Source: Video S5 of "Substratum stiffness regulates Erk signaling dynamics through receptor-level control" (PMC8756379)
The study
The authors culture MCF10A human mammary epithelial cells on fibronectin-coated polyacrylamide gels of different stiffness and film Erk signalling in single living cells.

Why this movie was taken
It compares parental cells with cells ectopically expressing EGFR tagged with FusionRed (EGFR-FR), on soft (0.1 kPa) and stiff (4 kPa) gels, in growth medium containing EGF. Four greyscale panels, left to right: 0.1 kPa parent, 0.1 kPa EGFR-FR, 4 kPa parent, 4 kPa EGFR-FR. The signal is taken to be the Erk kinase translocation reporter (KTR, iRFP-tagged), which leaves the nucleus when Erk activity is high and is nuclear when it is low; activity is read as the cytoplasm/nucleus ratio, not overall brightness. Spinning-disk confocal. The clock runs 00:00 to 06:00, read as hours:minutes (121 frames, so about 3 min apart). Scale bar 50 µm.

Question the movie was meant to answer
How does the reporter's location in individual cells behave over time in each of the four combinations of cell line and stiffness?

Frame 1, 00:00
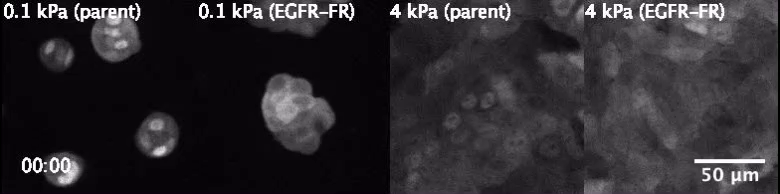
MCF10A cells sense EGF through EGFR, which drives Ras, Raf and MEK to activate Erk. Erk then phosphorylates the KTR, which favours its export, so a dark nucleus in a brighter cytoplasm means high activity and a bright nucleus means low activity. The reporter follows Erk within minutes, so it can reveal pulses that a fixed-cell average would hide. Adhesion to fibronectin lets the cells feel gel stiffness. The experiment asks whether stiffness shapes Erk dynamics, and whether extra EGFR changes the response on either gel.

On 0.1 kPa, the cells gain little traction and stay in rounded, compact clusters. Several parental cells hold the KTR in bright nuclei, so their Erk is low despite EGF in the medium, although darker nucleus-like areas suggest their neighbours differ. In the lobed EGFR-FR cluster, several cells have nuclei darker than their cytoplasm, consistent with higher Erk activity, probably because more receptor strengthens the signal.

On 4 kPa, both lines spread into near-continuous sheets. Some parental nuclei stand out as brighter, ring-like profiles, probably low-Erk cells with the KTR excluded from nucleoli. The EGFR-FR sheet is mixed and low in contrast, so many cells cannot be scored. One time point cannot separate steady activity from pulses.

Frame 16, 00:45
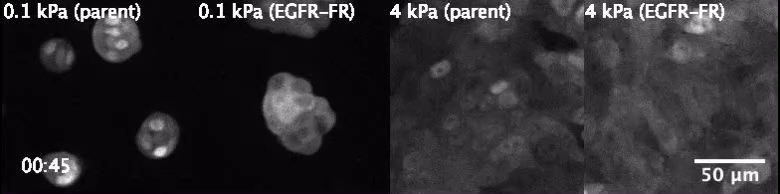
On the stiff gel, Erk in parental cells is switching in individual cells. By 00:15, one cell on the left of the sheet begins gathering KTR in its nucleus, which stays bright to 00:45, so its Erk has fallen. Near the middle, two more nuclei brighten by about 00:30. Three neighbouring ring-like nuclei, bright since the start, lose contrast between 00:36 and 00:45, and so does the nucleus of a dim cell lower in the sheet. Where it can be followed, the nucleus dims while the cytoplasm around it brightens, as KTR export predicts and defocus alone does not, so Erk is turning on. Their near-simultaneous loss could reflect ligand passed between neighbours, as reported in MDCK epithelium [PMC8548211].

Soft-gel parental cells show no comparable switching. The same nuclei keep the KTR for 45 minutes, with only slight dimming and recovery in one, so their low Erk is sustained although EGF is present. The soft EGFR-FR cluster keeps several dark nuclei, suggesting persistent activity. In the stiff EGFR-FR sheet, one or two cells near the top seem to gain nuclear KTR, but low contrast leaves most unscored.

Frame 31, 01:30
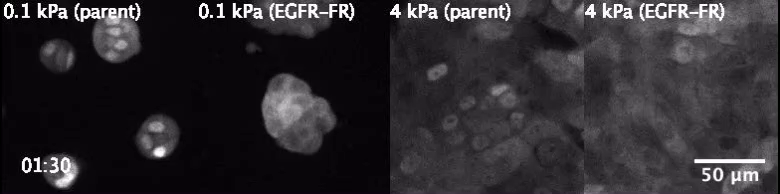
On the stiff gel, a shared Erk pulse ends in a group of parental cells. The ring-like nuclei that lost KTR together near 00:40 reach their lowest contrast around 00:54 to 01:00. Two of the three refill between about 01:06 and 01:21, so their Erk was high for roughly 30 minutes before feedback or phosphatases probably shut it down. A dim cell lower in the sheet, about 70 µm away, follows the same course: its nucleus stands out again from its darker surroundings by 01:24, so its Erk has fallen too. The brightest mid-sheet nucleus dims only partly around 01:00 and recovers. The third ring-like nucleus scarcely refills, so its Erk stays on, and the left-hand cell keeps a bright nucleus throughout. These exceptions argue against a field-wide focus shift and show that neighbours can share an activation without sharing its length.

Soft-gel parental cells again hold KTR in the same nuclei, strengthening the case for sustained low Erk. Nuclei in the lower part of the soft EGFR-FR cluster stay about 20% dimmer than their surroundings, so their Erk remains active. The stiff EGFR-FR sheet keeps a few bright nuclei near the top, with no clear pulses elsewhere.

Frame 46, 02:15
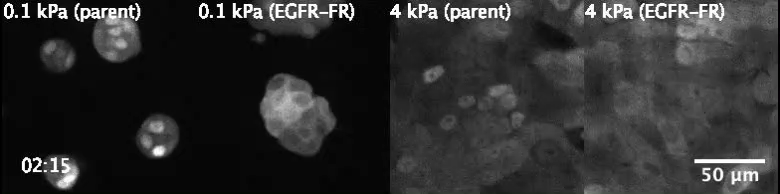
On the soft gel, Erk stays high in much of the EGFR-FR cluster. Nuclei low in the cluster keep excluding KTR, and a central cell's nucleus grows steadily darker than its surroundings between 01:30 and 02:15. Extra receptor probably sustains Ras-MEK signalling there. Parental clusters still hold bright nuclei; in one, a third nucleus gradually brightens, either because Erk falls or because the cluster rotates it into focus.

On the stiff gel, parental cells remain out of step. The brightest mid-sheet nucleus loses part of its contrast by about 02:00, consistent with Erk rising, while neighbours and the left-hand cell keep nuclear KTR. The dim lower cell's nucleus again blends with its surroundings from about 02:00, so its Erk is probably turning on a second time, some 80 minutes after the first. One ring-like nucleus has stayed faint since about 00:42, so not every active cell makes a brief pulse.

In the stiff EGFR-FR sheet, a cell at the right edge has a dark nucleus at 01:54. The reporter fills the cell evenly by 02:00, and it is round from 02:03. Falling Erk would leave a bright nucleus, so mitotic rounding with nuclear envelope breakdown is the better reading.

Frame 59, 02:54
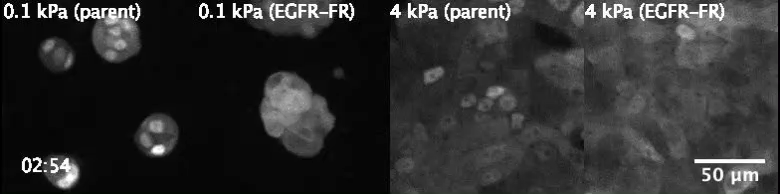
In the soft-gel EGFR-FR cluster, a central cell probably enters mitosis. Its nucleus excludes KTR more and more until 02:36. High Erk would do this, but the original ERK KTR also has cross-talk with a CDK1-inhibitor-sensitive pathway [PMC11871455], so the final deepening may partly report mitotic kinase. By 02:42 the nuclear boundary has vanished and the reporter fills the cell evenly, and by 02:54 the cell is rounder, as nuclear envelope breakdown predicts. Dark nuclei persist in neighbours at the top of the cluster, so the whole cluster has not shut Erk down.

In the stiff EGFR-FR sheet, the rounded cell at the right edge stays even until 02:30, elongates by 02:36 and is cut by a dark cleft by 02:39, leaving a smaller round cell below it. It has probably divided about 40 minutes after its nucleus disappeared. Near the top, one of two bright nuclei fades by about 02:39 while the other persists, consistent with asynchronous Erk activation.

Soft-gel parental cells keep low Erk. On the stiff gel, a mid-sheet nucleus, faint for nearly two hours, becomes ring-like by 02:42, and the dim lower cell's nucleus stands out again, so Erk has fallen in both; another nucleus below the group loses contrast, suggesting activation. The left-hand cell stays low.

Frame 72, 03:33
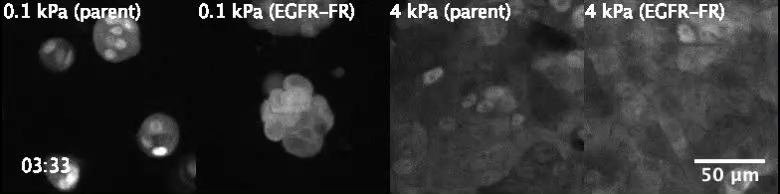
In the soft-gel EGFR-FR cluster, Erk stays high in several cells. One of two top cells loses its dark nucleus between 03:00 and 03:06, then becomes an even, blurred, dim sphere bulging from the cluster by 03:21. The KTR never fills its nucleus, so this is probably rounding, perhaps for mitosis, or movement out of the focal plane rather than Erk shutdown. Its neighbour and cells lower in the cluster keep dark nuclei. The suspected mitotic cell shows no clear cleavage or re-formed nuclei, leaving that reading unconfirmed.

Stiff-gel parental cells keep switching: the brightest mid-sheet nucleus and its round neighbour lose contrast by about 03:21, consistent with Erk turning on, while smaller nuclei beside them remain faintly bright and the left-hand cell stays low.

Most soft-gel parental nuclei retain KTR. In one cluster two dim while a third stays bright, from rotation or local Erk activation. In the stiff EGFR-FR sheet, the bright nucleus near the top persists, with no clear pulse elsewhere.

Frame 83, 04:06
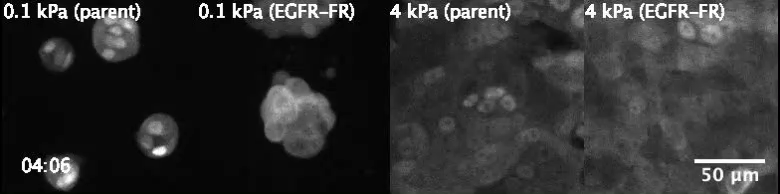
Erk finally turns on in the left-hand parental cell of the stiff sheet. Its nucleus, low-Erk since about 00:15, loses its KTR contrast within about six minutes, between 03:36 and 03:42, while the cytoplasm around it brightens slightly. It begins to refill from about 04:03 and is faintly visible at 04:06. Erk moves the opposite way in the mid-sheet group: nuclei that lost contrast by 03:21 are bright again by about 03:48 and stay so, consistent with a pulse of roughly 25 minutes ended by feedback or phosphatases. Another nucleus below the group becomes ring-like. Opposite changes in one sheet argue against a common focus shift.

In the stiff EGFR-FR sheet, a second nucleus near the top, to the right of the persistently bright one, fills with KTR by about 03:45. The nucleus that faded earlier lies below the pair and stays faint, so its Erk probably remains on for more than an hour.

Soft-gel parental cells again keep their nuclear KTR, so low Erk now spans four hours. In the soft EGFR-FR cluster, the bright central mass that rounded up spreads between about 03:42 and 03:54. A dark nucleus shows in the bright cell beside it by 04:06, perhaps re-formed after mitosis, though no cleavage is clear. Other dark nuclei persist lower down.

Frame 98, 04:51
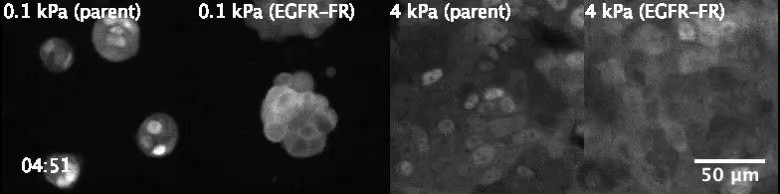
On the stiff gel, Erk shuts off again in the left-hand parental cell. Its nucleus passes half of its former KTR contrast by about 04:18 and is bright, with dark nucleoli, by 04:36, so its activation lasted roughly 40 minutes after hours of low Erk. One ring-like nucleus of the mid-sheet group loses its contrast by about 04:20 as Erk turns on there, while its three neighbours stay low. Nuclei lower in the sheet brighten.

In the stiff EGFR-FR sheet, the right-hand nucleus of the pair near the top loses KTR by about 04:36, so it was low in Erk for roughly 50 minutes; its long-bright neighbour keeps its contrast.

In the soft EGFR-FR cluster, a top cell's nucleus, darkest at about 04:24, disappears by 04:33 and the cell becomes an even, bulging sphere, so mitotic entry is likelier than Erk shutdown. The dim sphere beside it, whose nucleus vanished at 03:06, comes into focus as two smaller lobes from about 04:12, so it may have divided an hour after that. Other cells keep dark nuclei.

Most soft-gel parental nuclei retain KTR, but one in the upper cluster gradually fades, through rotation or local Erk activation.

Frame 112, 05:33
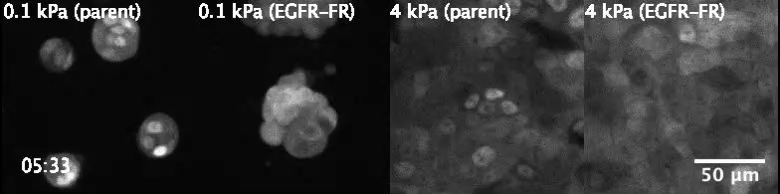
On the stiff gel, Erk turns on again in the left-hand parental cell. Its nucleus stays bright until about 05:21 but has lost its KTR contrast by 05:27. Low Erk therefore lasted roughly 65 minutes, and the two activations began about 105 minutes apart. The bright mid-sheet nuclei and the cell below keep nuclear KTR, so this switch is cell-specific.

In the soft EGFR-FR cluster, the sphere at the top probably divides: by 05:21 it is split into two smaller rounded cells, about 50 minutes after its nucleus disappeared, which fits mitosis better than Erk shutdown. One of the two fades out of focus by 05:33. A lower-left cell has its darkest nucleus at about 05:21 to 05:24, then by 05:30 becomes an even, bulging sphere, so it is probably entering mitosis likewise. Its last exclusion of KTR repeats what the top cell did just before rounding, so it may mix Erk activity with mitotic kinase. Cells lower in the cluster still exclude KTR.

In the stiff EGFR-FR sheet, one top nucleus remains clearly bright, so that cell's Erk has stayed low for hours. Soft-gel parental cells stay low in Erk.

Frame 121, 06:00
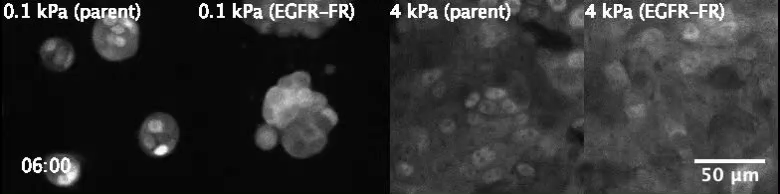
On the stiff gel, Erk begins to fall again in the left-hand parental cell. Its nucleus regains KTR from about 05:48 but has only part of its former contrast at 06:00, so the second pulse, already over 30 minutes long, is still ending. Two of the bright mid-sheet nuclei lose contrast by 06:00, probably as Erk starts to rise, while a third beside them and the cell below keep nuclear KTR. Repeated, cell-specific pulses probably reflect brief receptor inputs ended by feedback.

In the soft EGFR-FR cluster, two small adjoining cells at the top show faint darker centres by about 05:51 to 06:00. They are not sisters: one is left from the cell that split at 05:21, the other was beside it before then. Both probably have re-formed nuclei that exclude KTR, which suggests active Erk after mitosis. The lower-left sphere stays rounded; a dark band crosses it around 05:39 to 05:48, perhaps the chromosome plate, but it has not divided. Other cells retain dark nuclei.

Most soft-gel parental nuclei still hold KTR, so low Erk spans six hours. The stiff EGFR-FR sheet keeps its bright top nucleus, and two cells lower down brighten locally. Extra EGFR accompanies sustained KTR exclusion in this soft-gel cluster, while its effect on stiff gel remains hard to score.

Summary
EGFR passes the EGF signal through Ras, Raf and MEK to Erk, which drives the KTR out of the nucleus; feedback and phosphatases can then let it return. On 0.1 kPa, parental cells stay in compact clusters, and many keep KTR in the same nuclei for six hours, so their Erk stays low despite EGF. In the main soft EGFR-FR cluster, several cells keep dark nuclei, consistent with sustained Erk activity, and four cells lose their nuclear boundary and round up (02:42, 03:06, 04:33, 05:30), probably in mitosis. On 4 kPa, parental cells switch individually. The left-hand cell stays low from about 00:15 to 03:36, pulses until about 04:18, then turns on again near 05:24 and is only partly recovered at 06:00. Several mid-sheet cells turn on together near 00:40, and some turn off by 01:06-01:24. Two others lose nuclear KTR near 03:21 and regain it by 03:48. In the stiff EGFR-FR sheet, a few nuclei near the top change and one edge cell probably divides (02:00-02:39), but most cells cannot be scored.

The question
The movie answers partly. Soft parental cells mostly hold KTR in their nuclei (00:00, 01:30, 03:33, 04:51, 06:00); contrast fluctuates in some, but no clear switch is seen, which fits sustained low Erk. Several soft EGFR-FR cells exclude it for long periods (00:00-02:36 in the lower cells, again 04:09-06:00), but this rests mainly on one crowded cluster, so individual pulses there cannot be scored. The deepest exclusion comes just before rounding and may include CDK1-linked cross-talk of the reporter. Stiff parental cells show the best evidence for pulses: about 30 minutes in the shared event, 25 in two mid-sheet cells and 40 in the left-hand cell, whose two activations begin about 105 minutes apart. Others stay low for hours, and one stays active for nearly two. Stiff EGFR-FR cells remain unresolved: low contrast could hide active cells, pulses or intermediate activity. Nothing here shows that stiffness acts through EGFR abundance.

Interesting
1. At least four stiff-gel parental cells, up to about 70 µm apart, turned Erk on nearly together around 00:40; at least three turned off by 01:24 and one stayed on until about 02:36. The left-hand cell was independent. They may share ligand, as in MDCK sheets [PMC8548211]; dying cells also trigger Erk waves in MCF10A [PMC11308913], but no death was identified here. Confidence in the timing is moderate, in the cause low. An ADAM17 inhibitor, a caspase reporter and pulse correlation against distance would test this.

2. The soft EGFR-FR cluster changed from a smooth, lobed mass (00:00) to a knobbly one with bulging spheres (03:33-06:00), while parental clusters stayed compact. Mitotic rounding probably explains much of this: each sphere followed loss of a dark nucleus, and one split in two about 50 minutes later (05:21). Extra EGFR may promote division through Erk, but one cluster cannot show that, and weakened cohesion or extrusion could contribute. A DNA marker with and without MEK inhibitor, counted over many clusters, would test it.

3. Cells within single soft parental clusters differ persistently in nuclear KTR, including one nucleus so bright that it reaches the top of the display range, where changes could be hidden. Position or receptor access may set Erk, but a condensed, dying nucleus is possible. Confidence in the difference is moderate, in its cause low. Three-dimensional imaging with DNA, EGFR and caspase markers would help.

